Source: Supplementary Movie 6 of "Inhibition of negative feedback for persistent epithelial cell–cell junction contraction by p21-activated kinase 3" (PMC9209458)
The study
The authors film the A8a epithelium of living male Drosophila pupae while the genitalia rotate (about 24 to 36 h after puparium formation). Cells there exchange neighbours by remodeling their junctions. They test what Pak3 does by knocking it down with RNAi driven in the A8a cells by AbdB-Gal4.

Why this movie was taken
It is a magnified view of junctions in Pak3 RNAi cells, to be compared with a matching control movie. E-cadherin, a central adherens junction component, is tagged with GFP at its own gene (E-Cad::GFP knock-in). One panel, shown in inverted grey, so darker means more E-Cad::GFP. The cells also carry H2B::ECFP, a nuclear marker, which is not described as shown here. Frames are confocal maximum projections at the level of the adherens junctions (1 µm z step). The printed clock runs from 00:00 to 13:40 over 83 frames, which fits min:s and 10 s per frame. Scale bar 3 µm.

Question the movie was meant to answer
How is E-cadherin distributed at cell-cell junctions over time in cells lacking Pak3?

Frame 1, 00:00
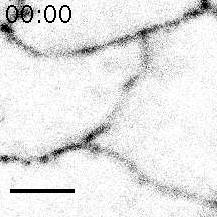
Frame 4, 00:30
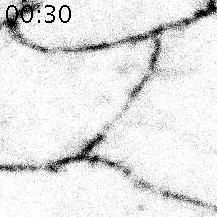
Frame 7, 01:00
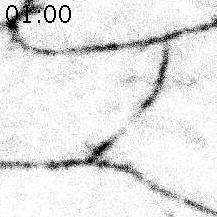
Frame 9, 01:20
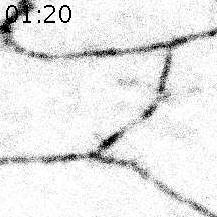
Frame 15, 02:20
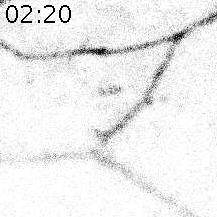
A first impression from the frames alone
A faint E-cadherin band crosses both cells at the level where the contact later breaks. Seen: by 00:30–00:40 a weak streak lies in each flanking cell at nearly the same level, with the linking contact between them. At 01:00–01:20 the streaks are still there, and the E-cadherin line thins and kinks at this level, with a tuft on one side. The earlier notes treat the tuft and the patch inside the adjoining cell as separate things. Inference: they could be parts of one transverse apical structure (a membrane ridge, or E-cadherin carried on an actomyosin cable) that spans two cells and pulls on the contact where it meets it. The band is visible before the gap, so it may mark or cause the weak point. A shallow fold of the apical surface caught by the maximum projection could look the same.

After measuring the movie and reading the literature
Faint streaks beside a contact briefly line up
Faint E-cadherin streaks on the two sides of one contact between fly cells start level and then drift apart; the right one is a protrusion the authors already marked, and the contact is already dim at its base in the first frame and never breaks there.

The first reader proposed that a left and a right E-cadherin streak, in the two cells flanking one contact, are parts of a single transverse structure that is present before the contact weakens and may pull it apart. The tests this claim needs most cannot be run: there are no z-planes, no actin or myosin channel, and no time before the streak and the dim spot, since both are already there in frame 1. All that follows concerns one contact in one movie.

The streaks are real. The left stands out in 12 of 12 frames and the right in 9 of 9. In frames 4-7 they are level within 0.2 µm, and their profiles along the contact correlate in 8 of 8 early frames, above shifted copies in 4 of them. A weak bridge joins the left patch to the contact in 8 of 8 frames 3-10. This favours some early link and must be set against my reading.

But the band does not last. From frame 8 the heights part, by up to 0.56 µm, with partial return later. The left patch moves away from the contact, and the correlation turns negative in frames 9-11, when the kink is sharpest. A taut structure through both cells would be expected to stay aligned then.

The contact is dimmer at the right streak's root in 16 of 16 frames. The dip deepens from 0.63 to 0.42 of its flanks between frames 7 and 9 and then recovers. It is 0.49 in frame 1, and never falls to interior level, so no break occurs there. The lowest point lies lower down in 11 of 11 frames 1-11, though at the root level in frames 12 and 13.

The paper covers the main parts. Fig. 4c prints this movie at 00:40 and masks the right streak as a protrusion, marking E-cadherin loss beside a second one; the text states that E-cadherin sometimes falls at protrusion bases. The left patch is visible but unmarked. I infer a loose protrusion or cluster in the neighbour; a shallow fold remains possible.

A later pair of spurs is offset in 8 of 8 frames; the contact dims at their level in some frames but is not broken. The one control movie able to show a paired band shows none by eye; the other four cannot test it. What is left as new is one brief alignment, untested as to cause. Single z-planes with Lifeact or myosin would decide it.

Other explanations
1. One transverse actomyosin-linked structure across both cells pulling on the contact, about 9%. For: level in 4 of 4 early frames, positive left-right correlation 8 of 8 frames, weak bridge 8 of 8, shared drift, short deepening of the dip in frames 7-9 with the kink. Against: offset grows to 0.56 µm, correlation turns negative in frames 9-11 just when the kink is strongest, left patch recedes to about 1.7 µm, bridge fades. Tests needed but impossible here: z-planes, Lifeact or myosin, laser cut.

2. Shallow apical fold caught by the projection, about 13%. For: 1 µm z steps, focus changes (lower contacts fade from frame 12), streaks on both sides at one level early. Against: right streak stays at the kink while the left separates. Not excludable without z-planes.

3. Noise or display artefact, about 3%. Against: persistent at z 3-12.

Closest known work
PMC9209458 (opened; source, nearest): same movie, right streak marked as a protrusion, E-cadherin loss at protrusion bases. Left as new: only the unmarked left patch and its brief alignment.

PMC6119192 (opened, passages): zebrafish endothelial junction-based lamellipodia carry VE-cadherin and F-actin, without dissolving the existing junction. Same kind of structure, other tissue.

PMC10173786 (opened, passages): MDCK junctions with actin-rich lamellipodia-like protrusions, contributing to junction integrity.

PMC6291457 (opened, passages): amnioserosa myosin appears transiently at gaps in junctional E-cadherin; related to the pulling idea, no band across two cells in the passages read.

PMC12448320 (title and abstract opening only): review of supracellular actomyosin.

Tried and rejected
Lasting single band: rejected by growing offset and the sign change of the left-right correlation. 'Band first, gap later': not shown, both present in frame 1; not testable here. 'Contact breaks at the band': not seen, minimum 50 against interior 12-19, although it is the lowest point of the contact in frames 12-13.

Measurements against my reading: weak bridge, early correlation above shifted copies in 4 of 8 frames, joint drift, partial return of the offset after frame 12, short deepening of the dip in frames 7-9. In the later pair the contact dims at spur level: its lowest row lies at or within 2 rows of a spur in frames 79-81 (3 of 8), 62-106 against medians 98-141.

Limits: the dip-to-root r of 0.93 took the nearest of several minima, and a check searched within 8 px of a given level, so both favour coincidence. Vertex and kink positions were placed by eye. Shift p values are per frame, on correlated frames, not corrected. A bridge test with fixed reference rows was contaminated by the slanted contact in frames 4-6. Right tracking failed in frame 13 and from 18 on. Left-axis extrapolation (misses of 6-24 px) is too noisy to use. Interior blobs: 2.01 per 10,000 px in Pak3 RNAi, 0.62 in control, one movie each and inflated after frame 12.

